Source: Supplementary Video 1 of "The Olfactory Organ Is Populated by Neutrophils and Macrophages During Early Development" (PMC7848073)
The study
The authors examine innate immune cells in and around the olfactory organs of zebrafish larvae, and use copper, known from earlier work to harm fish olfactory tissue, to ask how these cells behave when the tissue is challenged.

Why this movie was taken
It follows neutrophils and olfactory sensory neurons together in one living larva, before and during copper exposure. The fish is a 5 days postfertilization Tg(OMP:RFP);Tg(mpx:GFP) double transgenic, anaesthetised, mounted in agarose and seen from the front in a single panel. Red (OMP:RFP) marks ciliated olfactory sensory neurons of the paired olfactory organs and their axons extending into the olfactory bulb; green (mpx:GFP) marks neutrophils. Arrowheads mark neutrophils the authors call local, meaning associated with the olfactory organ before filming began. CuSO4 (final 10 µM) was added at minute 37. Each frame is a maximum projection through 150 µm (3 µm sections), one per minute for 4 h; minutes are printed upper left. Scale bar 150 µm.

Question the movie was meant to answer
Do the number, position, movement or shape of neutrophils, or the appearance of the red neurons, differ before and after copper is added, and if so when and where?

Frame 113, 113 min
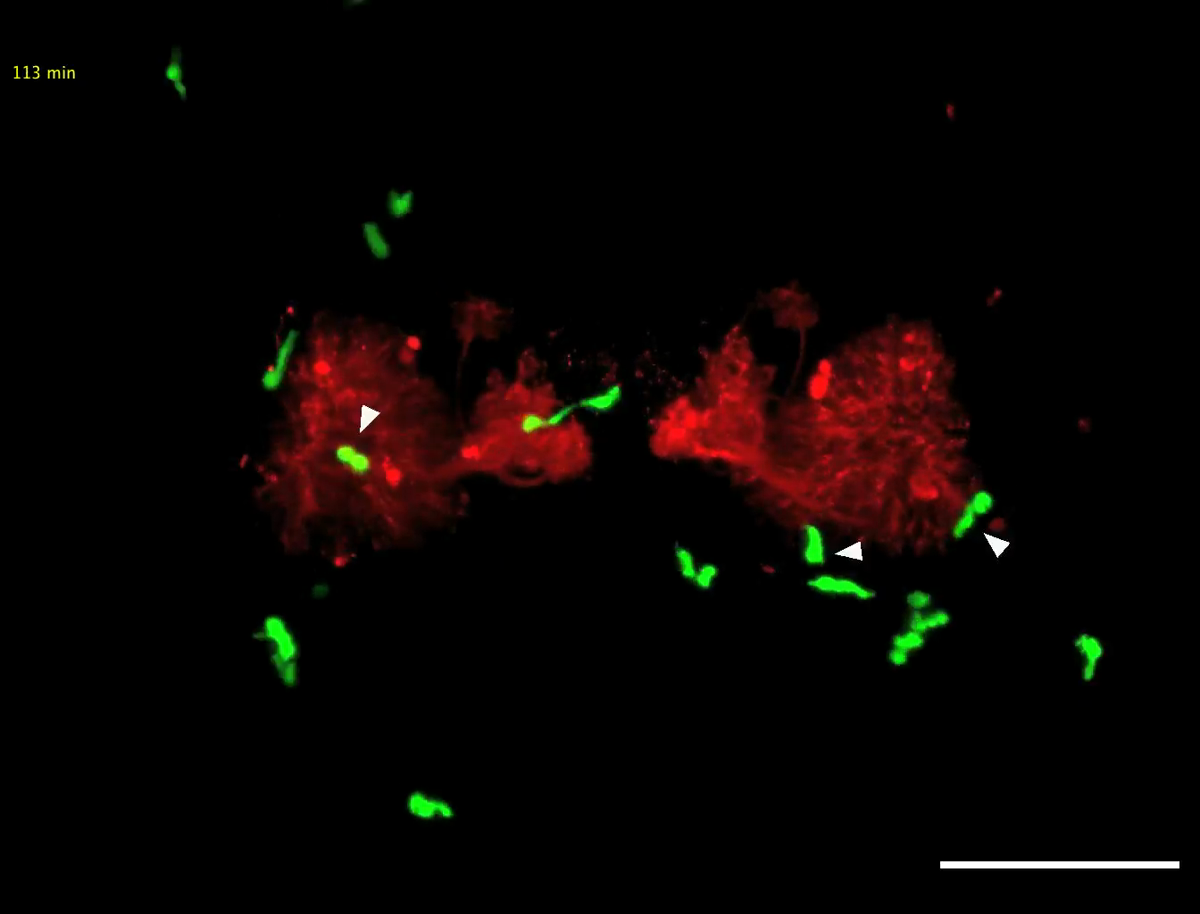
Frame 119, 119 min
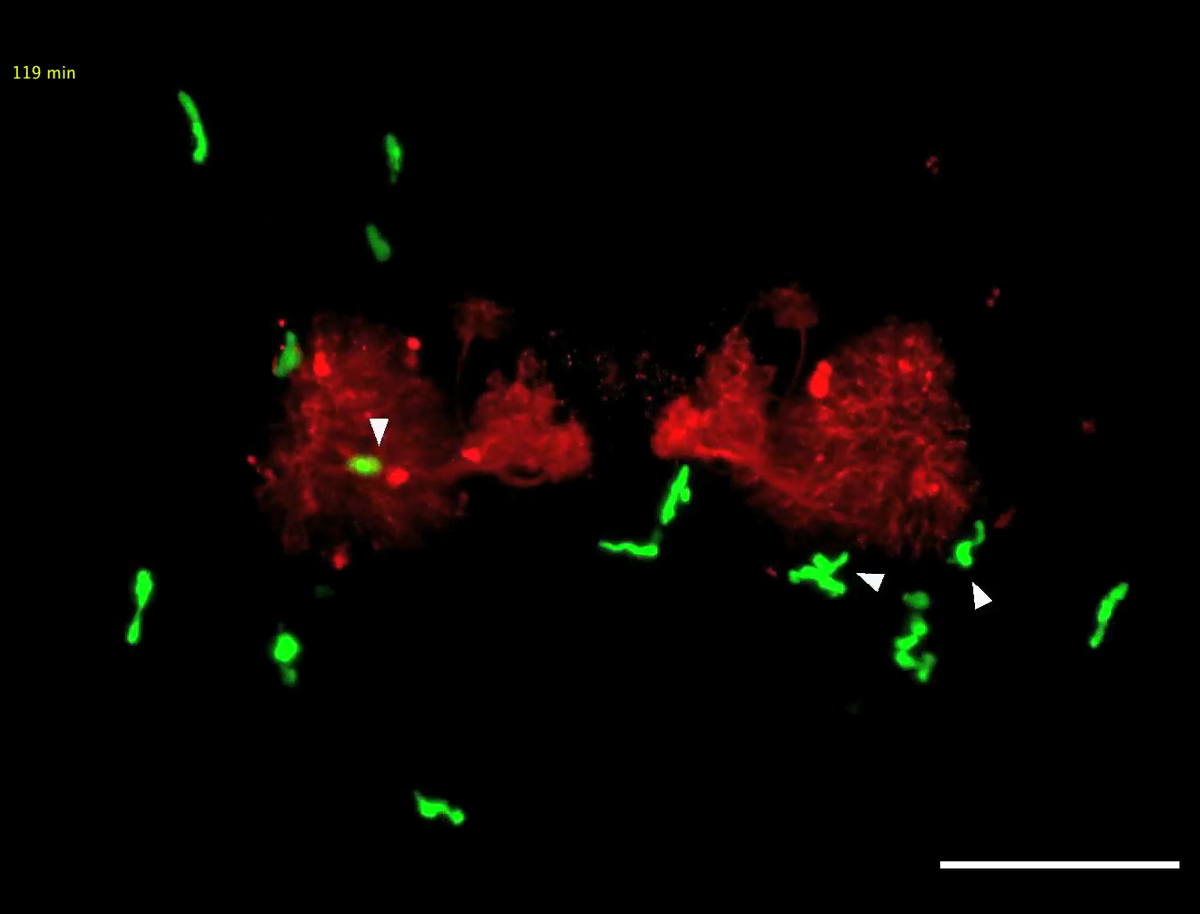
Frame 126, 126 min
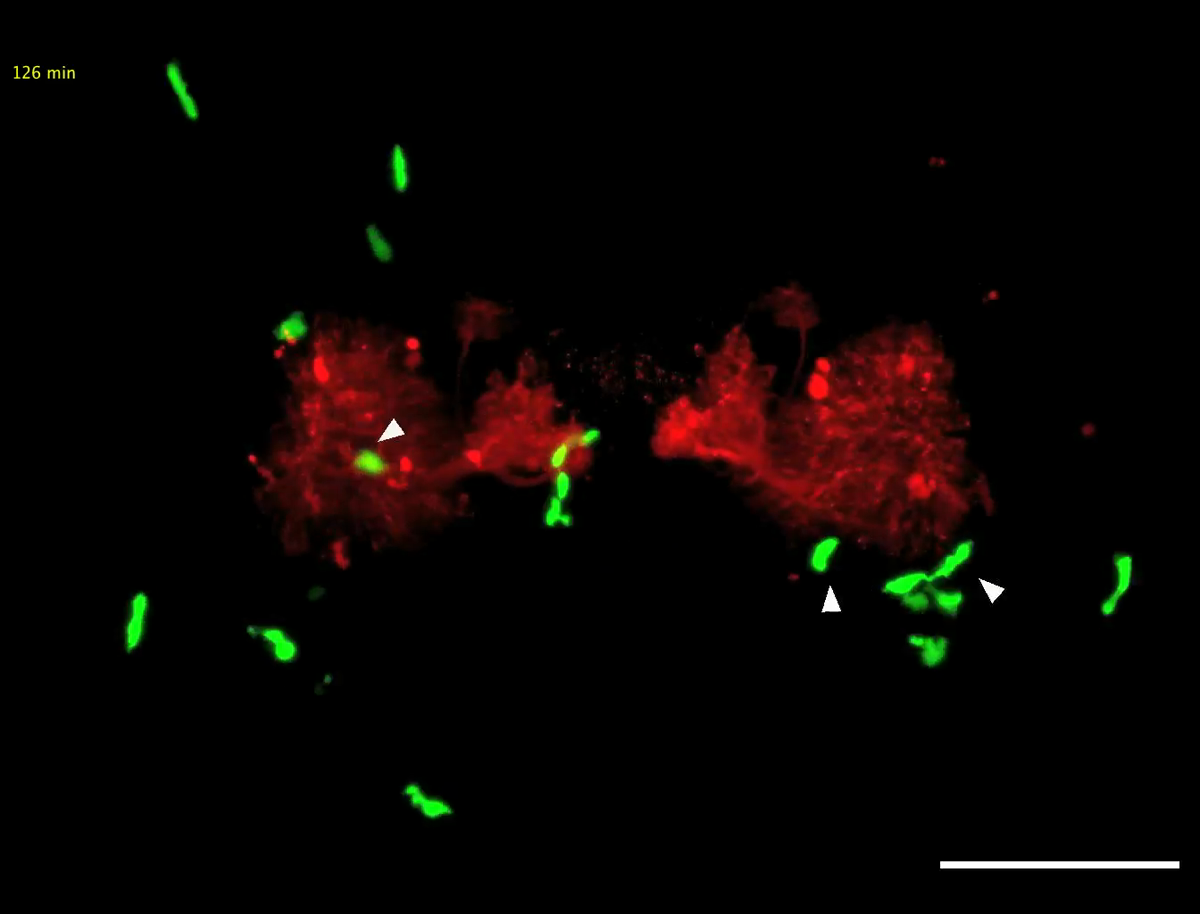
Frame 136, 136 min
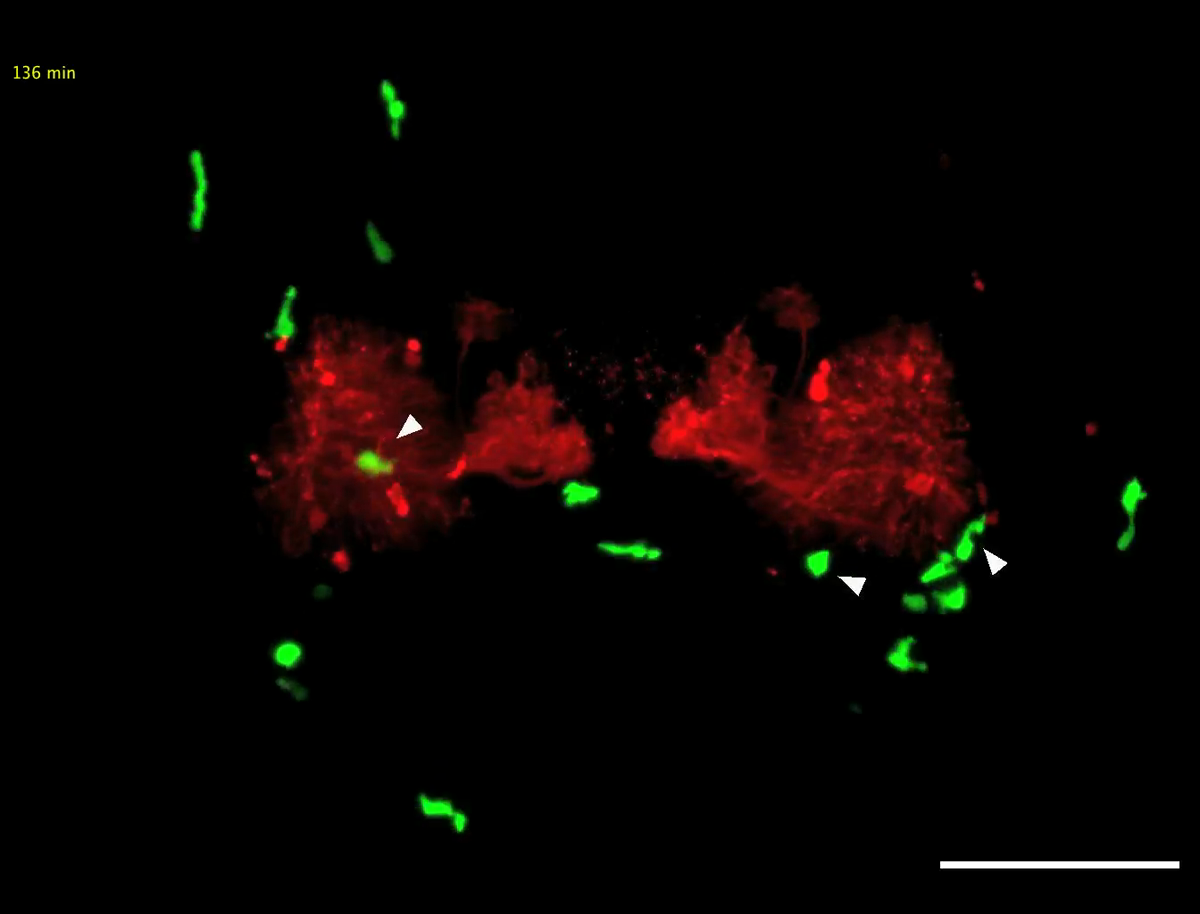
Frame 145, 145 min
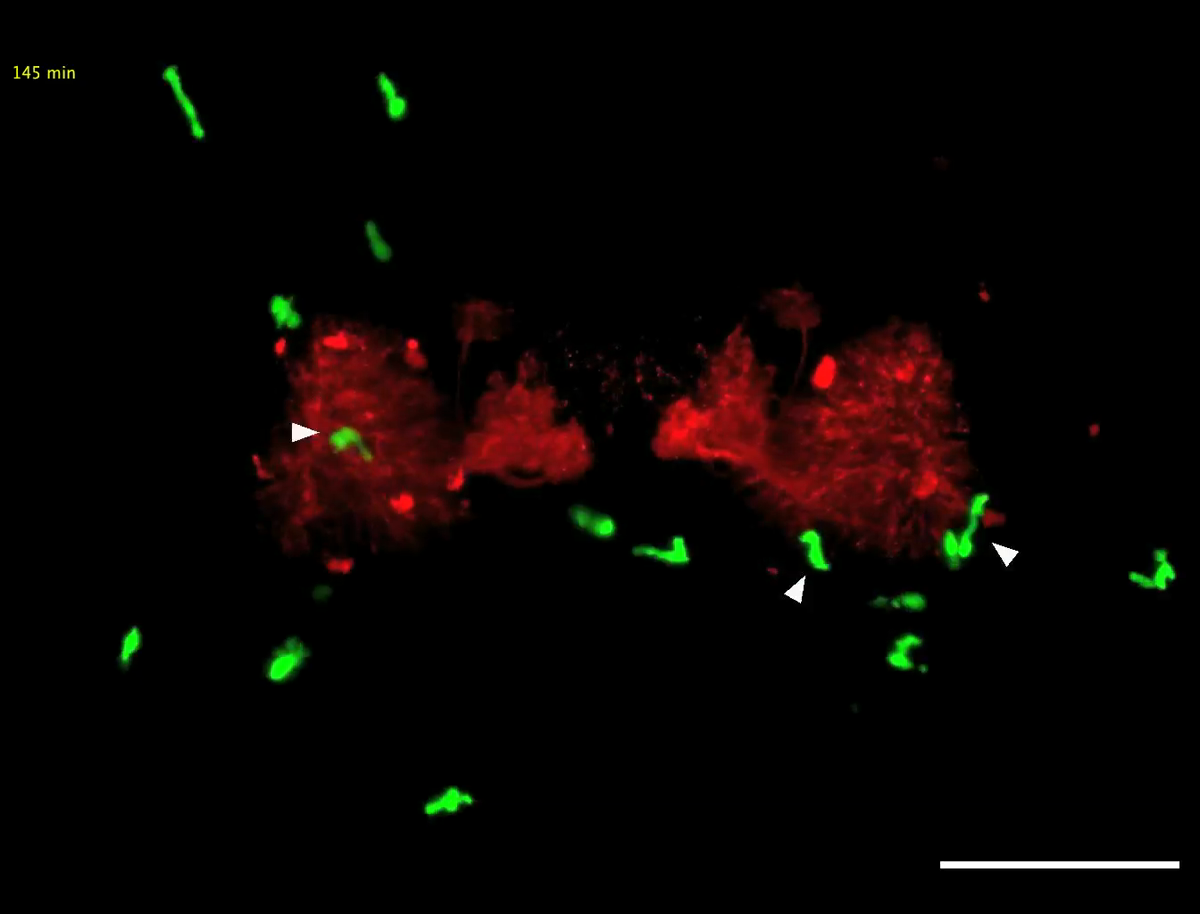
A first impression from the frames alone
Post-copper neutrophil grouping sits at a roughly mirror-symmetric site outside the olfactory epithelium, perhaps a head neuromast. Frames: from about 103-110 min several neutrophils gather below and lateral to the opposite organ. At almost the mirror position below the first organ, one or two neutrophils also park from about the same time, and one stays near there to 240 min. The notes treat the grouping as one-sided and organ-directed, but its core lies below the RFP neurons on both sides. Established knowledge: micromolar copper rapidly kills lateral-line hair cells in larval zebrafish and attracts leukocytes to neuromasts, some of which lie on the head. Inference: the focus may be an injured neuromast or a paired vessel, with olfactory margin contact as a side effect. No hair cells or vessels are labelled here.

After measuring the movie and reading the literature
Immune cells gather at paired spots below nose
About an hour after copper was added to one larval fish, neutrophils parked for over two hours at two roughly mirror-image spots below its olfactory organs, close to where a probable pair of lateral-line sense organs lies in another fish of the same paper; cells also use these spots without copper, and the cause is untested.

The cause of this grouping cannot be tested here: nothing labels hair cells or vessels in Video 1, and there is no untreated movie. What can be shown is where the cells stop and when.

In this one larva, 2 of 2 sites below the olfactory organs are empty of neutrophils for the first 72 minutes and occupied in every frame from minute 109 to the end. They match in height within 4 pixels, miss exact mirror symmetry by about 28 um sideways, and lie about 80 um below the red neurons; the fish does not drift. The sides are unequal: the right gathers up to two or three cell-equivalents, the left is mostly one cell. On the right the cells surround a fixed, emptier core, a pattern stronger than at 8 of 8 comparison spots; the left has no ring.

Leukocytes use the equivalent place in 3 of 4 other movies opened; the fourth does not show it. Macrophages build up on both sides in Video 2, and neutrophils stop on both sides in Video 4, briefly on the right. But some cells were there before copper in Videos 2, 3 and 4, and a control larva in Fig. 5A has groups on both sides. Copper appears to increase use of the place; it is not required.

The neuromast idea has real but indirect support. Fig. 1B shows two round Sox2-positive bodies, unmarked but like the labelled neuromasts, just ventrolateral to the organs. Mapped onto three movies, 6 of 6 cluster centres fall 19-39 um from them and at least 181 um from other bodies. This uses one older fish, hand-read positions and centres I had already chosen. Nasal and infraorbital neuromasts are present by this age, and the same copper dose draws neutrophils to neuromasts (PMC3022775).

Several results count against it. None of the 6 other neuromast positions in Video 1 shows a sustained gathering, and the other movies are mixed. Stable occupation starts about an hour after copper, later than the published 20-40 minutes. TUNEL marked only the olfactory organs. The authors favour a ventral-lateral lymphatic, although their Fig. 3 marks it only at 15 days. A resident niche in nearby fli1a-positive tissue is equally possible.

I conclude that a paired stopping place is seen, while neuromast injury as its centre is about 35% likely. The clusters are partly shown in the source and neutrophil attraction to copper-damaged neuromasts is known. What is left as new is the place, and the caution that cells near the nose may answer to a neighbour.

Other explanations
1) Resident niche or route in ventrolateral tissue, not needing copper, about 35%. For: control Fig. 5A; cells before copper in Videos 2, 3 and 4 L; a paired diffuse fli1a+ patch of unknown identity there in Video 4. Against: both Video 1 discs empty for 72 min. 2) Ventral-lateral lymphatic (the authors' reading), about 25%. For: Fig. 8B' cluster on a lyve1b+ vessel at 7 dpf, Fig. 10, Fig. 9D lymphatic along the ventrolateral organ at 15 dpf. Against: Fig. 3 marks this branch only at 15 dpf, not at 5 dpf; the core is about 80 um below the RFP+ edge. 3) Chance parking, about 5%: L is mostly one cell and single cells park elsewhere, but both sides recur in three fish. 4) Artefact: excluded by stable RFP position and visible arrivals. The rivals can coexist.

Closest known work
Nearest: PMC3022775 (opened): 10 uM CuSO4 damages neuromasts and neutrophils cluster there within 20-40 min and stay for hours; leukocytes also enter the nose on long exposure. Left as new: the specific paired place beside the olfactory organs, used by neutrophils and macrophages; not its mechanism. PMC7848073 (opened, source): same clusters partly shown, explained by organ damage and lymphatics. PMC10423815 (opened): maps nasal, IO1 and other head neuromasts; no immune cells in passages read. PMC11844535 (opened): anterior neuromast development; no copper test seen. PMC9186071 (opened): adult olfactory neutrophils after copper; no neuromast link found. PMC7820375 (abstract only): macrophages enter neuromasts within 20 min of neomycin.

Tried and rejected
Drift: rejected. One-sided grouping: rejected, 2 of 2 sites held from 109 min, though L is mostly one cell. Copper as a requirement: rejected by Videos 2, 3, 4 L and control Fig. 5A. Recruitment to head neuromasts in general: not supported, 0 of 6 other positions in Video 1. In the other movies it is mixed: Video 2 dorsal L rises 82 to 2195 px but dorsal R falls 3275 to 2660 and the medial discs change little; Video 4 medial L rises 0.27 to 0.81, medial R falls 0.73 to 0.42, and dorsal L rises only late, 0.00 to 1.00. Ring on L: none. Macrophage rounding by solidity and eccentricity: no change; mean blob area doubled, 704 to 1418 px, partly from cells touching. A check returned no output and a check stopped at an off-frame Video 2 position; the remaining tests were run in a check.

